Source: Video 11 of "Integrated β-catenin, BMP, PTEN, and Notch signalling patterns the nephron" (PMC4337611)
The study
The authors culture whole embryonic mouse kidneys (dissected at E12.5) and use small-molecule inhibitors, reporter mice and time-lapse microscopy to ask how signalling pathways affect the formation of the parts of the nephron, the kidney's filtering tubule.

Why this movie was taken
It compares kidneys with Notch signalling inhibited, with or without inhibition of PI3K as well. Both carry TCF/Lef::H2B-GFP, a nuclear GFP reporter of β-catenin signalling (green, brighter with more activity); the ureteric bud was already known to express it. Left: 2 µM DAPT (γ-secretase inhibitor, blocks Notch). Right: 2 µM DAPT plus 20 µM Ly294002 (PI3K inhibitor; the caption writes Ly294003). Top: GFP over brightfield; bottom: GFP alone. There is no untreated control in this movie. Widefield imaging, 4× objective. The printed clock runs from 0 to 2580 min over 44 frames, about 60 min apart if evenly spaced. Scale bar 250 µm.

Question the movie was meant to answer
How do kidney growth and form, and the level and location of the β-catenin reporter signal, compare over time between the two treatments?

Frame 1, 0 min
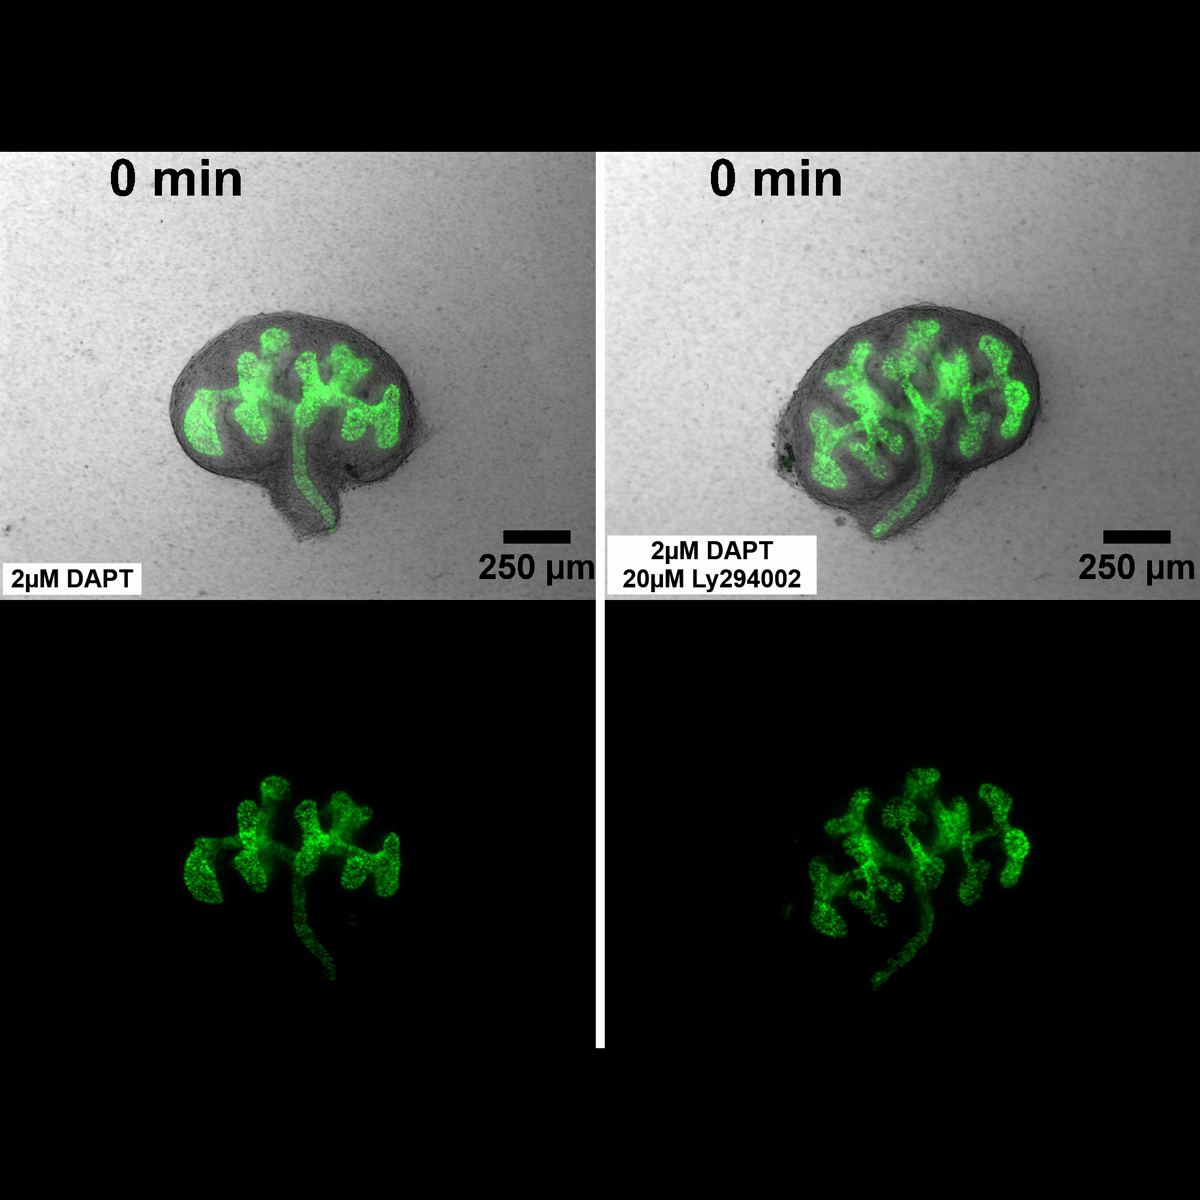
Each explant is an embryonic kidney built from two interacting tissues: the ureteric bud, an epithelial tree that will become the collecting ducts and ureter, and the metanephric mesenchyme around it. Normally, mesenchymal GDNF drives bud tips to branch through Ret, partly via PI3K. The bud makes Wnt9b, more in its stalks than its tips (PMC3928513), which induces cap mesenchyme to form renal vesicles; these become S-shaped bodies patterned from distal (next to the bud) to proximal (toward the glomerulus). Notch has been thought to promote the proximal fates, though later genetic work gives it a role in all segments (PMC6828815), so DAPT challenges nephron formation or patterning. Adding Ly294002 asks whether PI3K activity shapes β-catenin signalling and growth in this Notch-inhibited setting.

At the start, β-catenin reporter activity is essentially confined to the bud in both kidneys: speckled nuclear GFP fills the tips and branches and is weaker in the ureter stalk, while the mesenchyme is dark. That fits earlier work, in which this same reporter was not detected in the cap mesenchyme or nascent nephrons (PMC3070816). No nephron is recognisable by its reporter, so any with low activity would be missed. The two trees are about equally wide (0.8 mm) and similarly bright, but the organ receiving both inhibitors covers nearly a fifth more area and already carries more branches, probably natural variation, so later comparisons should be made against each kidney's own start. H2B-GFP is long-lived, so a fall in signalling would appear late, as dilution through division or slow decay.

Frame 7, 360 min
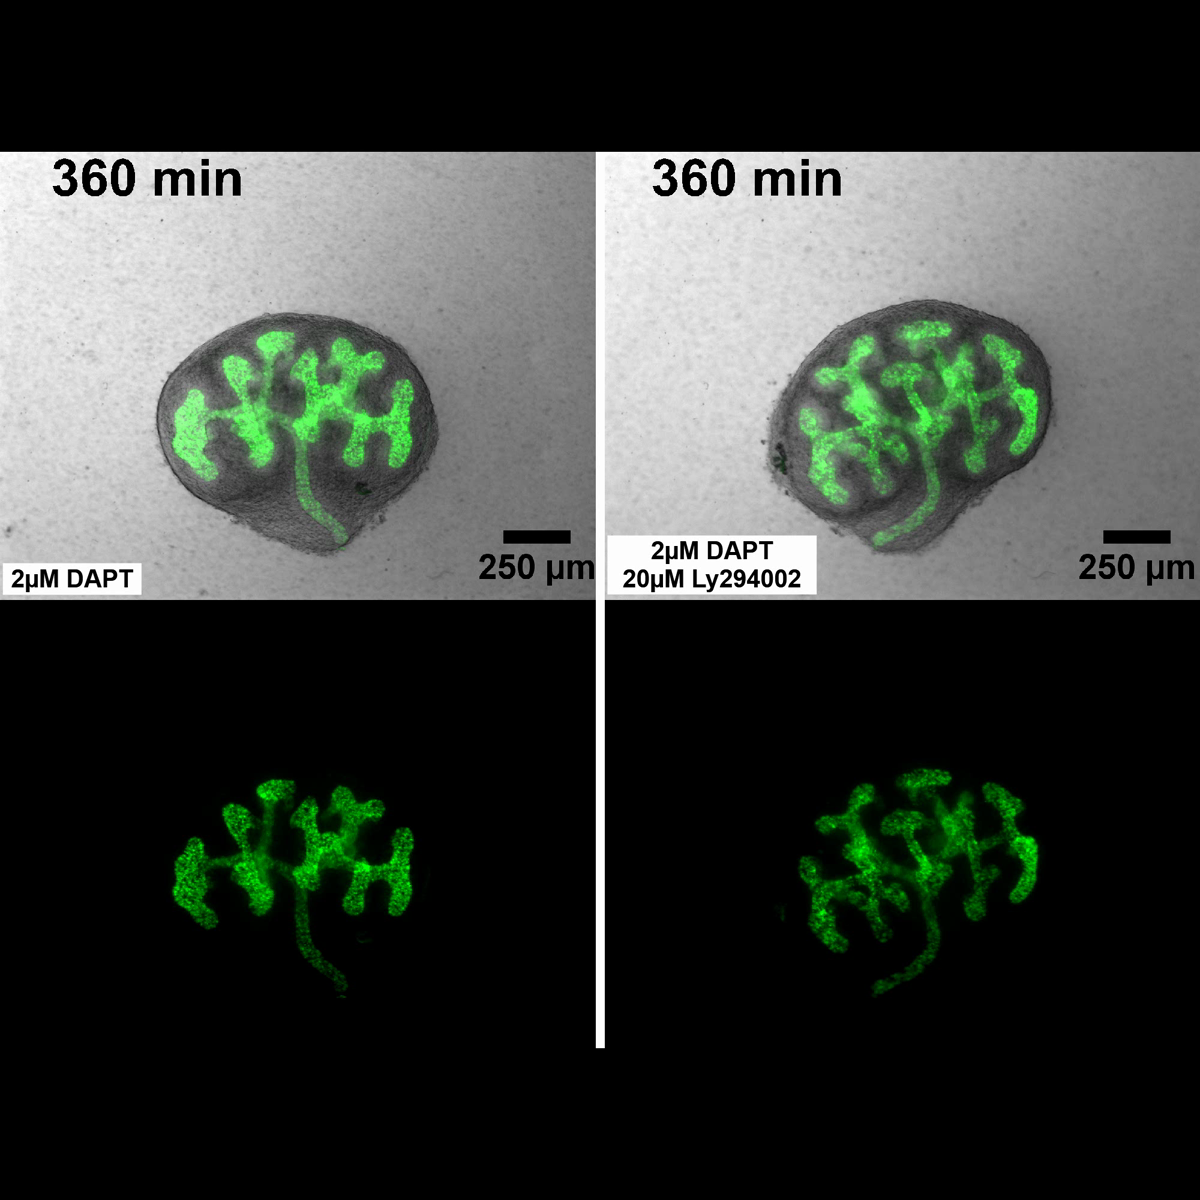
Ureteric bud tips keep remodelling in both kidneys, so neither Notch inhibition nor added PI3K inhibition has stopped branching in the first six hours. With DAPT alone, the rounded outermost ampulla lengthens into a bar with lobes at its ends, and the peripheral tip opposite the ureter broadens and flattens. With both inhibitors, two tips widen into T shapes, the usual prelude to a split. The PI3K-inhibited bud may be using morphogenesis already under way, or Ret's other outputs, such as ERK, may sustain it.

Both organs enlarge, in area by about 20% with DAPT alone and 8% with both inhibitors. Part of this is probably flattening onto the support rather than proliferation: the DAPT-only kidney's narrow cuff of mesenchyme around the ureter spreads steadily into a broad skirt.

β-catenin reporter activity stays essentially in the bud. The DAPT-only bud becomes about a tenth brighter, while the doubly treated bud keeps its starting level. The gap therefore opens because one tree gains signal, not because the other loses it. More reporter may be accumulating, or the flattening tissue may simply be easier to image. A faint patch under the DAPT-only tip opposite the ureter is too indistinct to identify; the rest of the mesenchyme remains dark.

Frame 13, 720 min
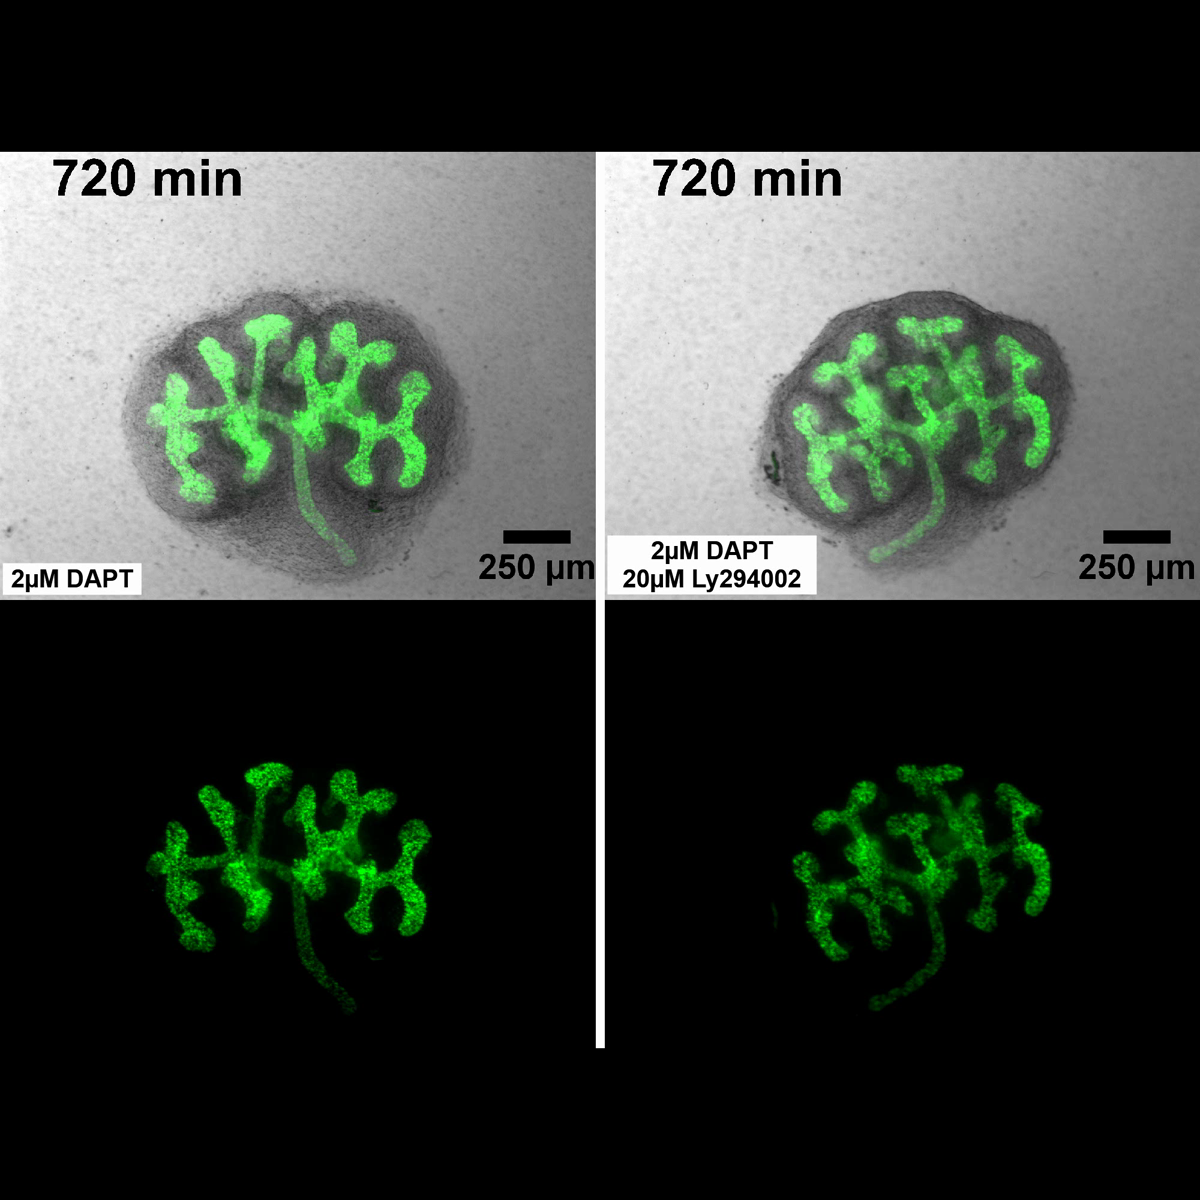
The two kidneys now diverge more in expansion than in branching. With DAPT alone, the ureteric bud drives its tips outward on lengthening stalks, and the outermost bar resolves into several lobes, so its tree widens by roughly a sixth. With PI3K also inhibited, the bud still splits: the T-shaped peripheral and central tips become distinctly two-lobed and an outer tip broadens. Its tree widens less than half as much, suggesting that PI3K inhibition limits elongation and growth more than tip splitting.

The DAPT-only organ's smooth margin frays from about 600 min as peripheral, probably stromal, cells spread onto the support. The doubly treated organ keeps a sharper, more compact edge, as expected if PI3K supports migration, although one explant may simply attach later.

β-catenin reporter activity rises further in the DAPT-only bud, to about a fifth above its start, while the doubly treated bud still averages its starting level, with only its brightest nuclei slightly dimmer. In the DAPT-only kidney, two weak reporter-positive profiles now stand out against the dark mesenchyme: a looped one beneath the tip opposite the ureter and a short tongue beneath its neighbour. Both lie where the first nephrons would form and are probably early nephrons, though out-of-focus bud is possible. In the doubly treated kidney, a blurred rounded profile between two inner branches is equally ambiguous.

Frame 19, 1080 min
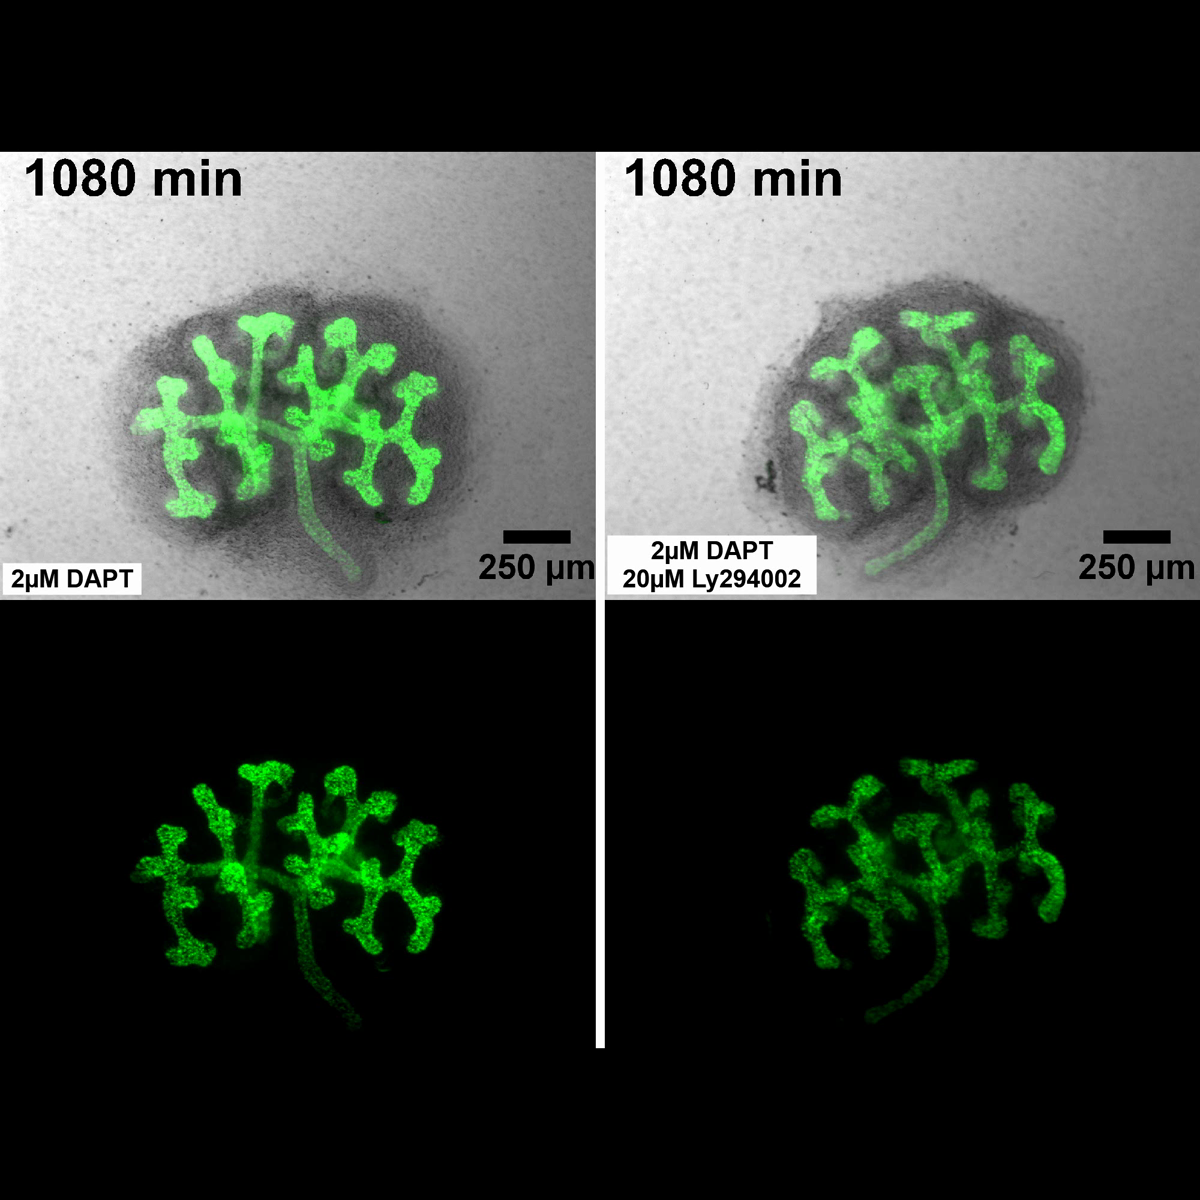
Both ureteric buds keep branching. In the kidney given DAPT alone, the lowest outer tip flares into a bar and the tips on the opposite flank broaden into lobes, widening the tree by roughly a tenth. The PI3K-inhibited tree widens by about 6–7%, so the gap is smaller than before; its T-shaped tips separate further and its outer stalks lengthen modestly.

From about 900 min, the doubly treated organ's compact margin also loosens and spreads. PI3K inhibition therefore seems to delay spreading at most, which favours later attachment over the migration block I suggested.

β-catenin reporter activity now differs clearly, mainly because the DAPT-only bud has grown steadily brighter, to about 30% above its start. The doubly treated bud is only just beginning to fade, by a few per cent on average. Reduced β-catenin signalling with both inhibitors, perhaps through relief of GSK3 inhibition, would fit, but so would reduced protein synthesis or greater tissue thickness.

Rounded condensations beside some tips in both organs are probably early nephrons. The looped DAPT-only profile opens into a hook between the flattened tip and its stalk. In the doubly treated kidney, a second blurred, reporter-positive profile emerges beside an inner branch.

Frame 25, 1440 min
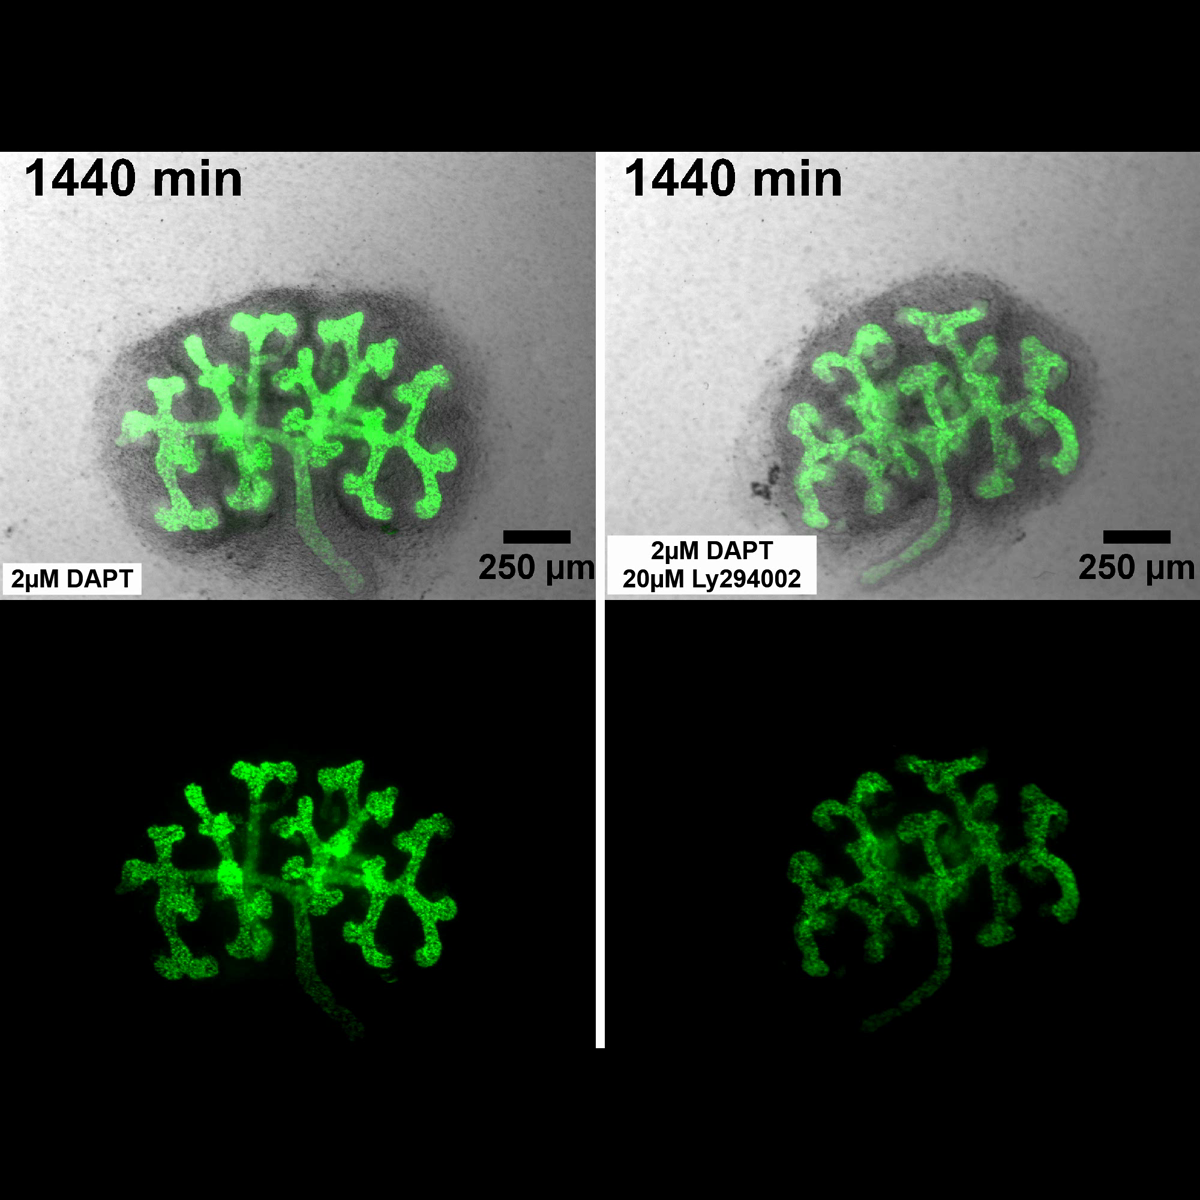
Early nephrons next to the bud show weak β-catenin signalling, most convincingly with DAPT alone. The hook beneath the tip opposite the ureter persists, and the profile below the neighbouring tip now has two strands. With PI3K also inhibited, rounded condensations nestle against several tips, so early nephron formation is probably under way there too. One tucked under the longest outer branch has a weak reporter-positive rim where it meets the bud; elsewhere the signal is too blurred to separate from bud overlap.

Both buds still branch: the rounded DAPT-only tip beside the flattened one flares into two corners, while doubly treated tips lengthen and curl around condensations. The DAPT-only tree widens by about 9% and the doubly treated one by about 5%, so the elongation difference persists and a sustained effect of the PI3K inhibitor remains plausible.

The doubly treated bud fades gradually, to about 8% below its starting average, while the DAPT-only bud averages about a third above its own. The intensely bright DAPT-only junctions are probably branches stacked in depth or tips pointing along the line of view, since widefield sums their signal, though compact reporter-rich nephrons cannot be excluded.

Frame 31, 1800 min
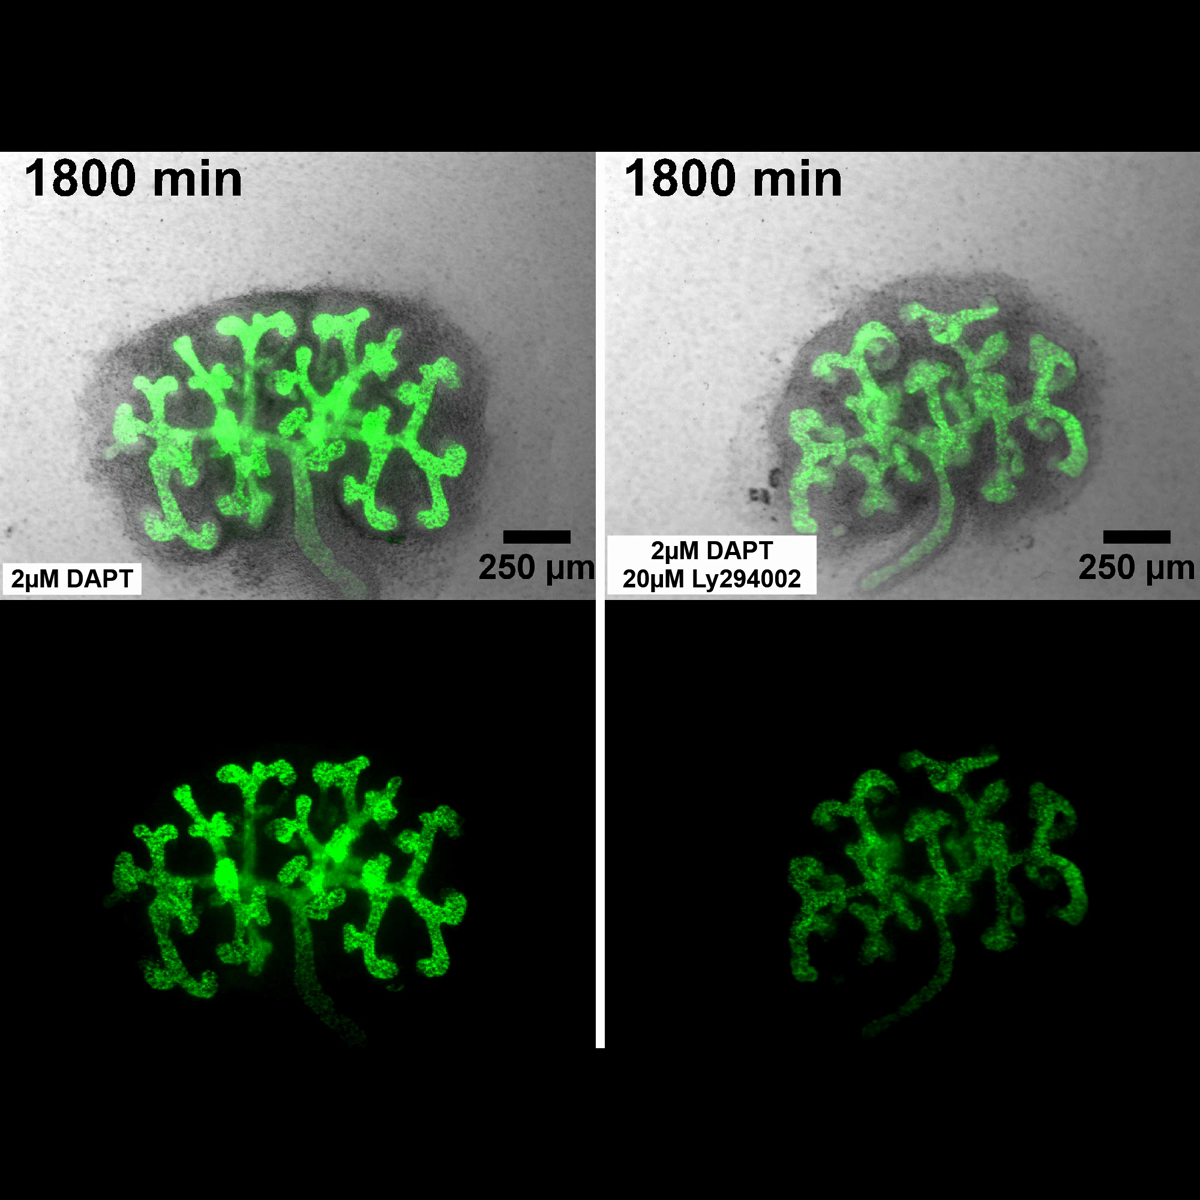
The DAPT-only bud keeps branching at its periphery: the lowest outer bar becomes two distinct lobes, one pushing outward and down, and the T-shaped tip opposite the ureter spreads and its arms curl downward. With PI3K also inhibited, established tips mostly curl and thicken around neighbouring condensations, and few new lobes appear. The DAPT-only tree widens by about 5% and the doubly treated one by 2–3%, so expansion is slowing in both, and PI3K inhibition seems to leave less new branching rather than a halt.

β-catenin reporter activity diverges further. The DAPT-only tree is nearly 40% brighter than at its start, whereas the doubly treated tree averages about 10% below its own. This tree-wide fade is slow, as expected when stable H2B-GFP is no longer replaced as fast as it is diluted or decays, but it cannot separate reduced β-catenin signalling from a general loss of protein synthesis.

A doubly treated nephron is now resolved: under the longest outer branch, a pale body with a dark cleft, probably comma- or S-shaped, carries weak reporter that is brightest at the end joined to the bud and fades away from it. Strongest activity at the distal end fits the proposed β-catenin gradient along the nephron (discussed in PMC6828815). The DAPT-only hook and curved profile persist without clearly brightening. With Notch blocked in both kidneys, this cannot reveal Notch's own effect.

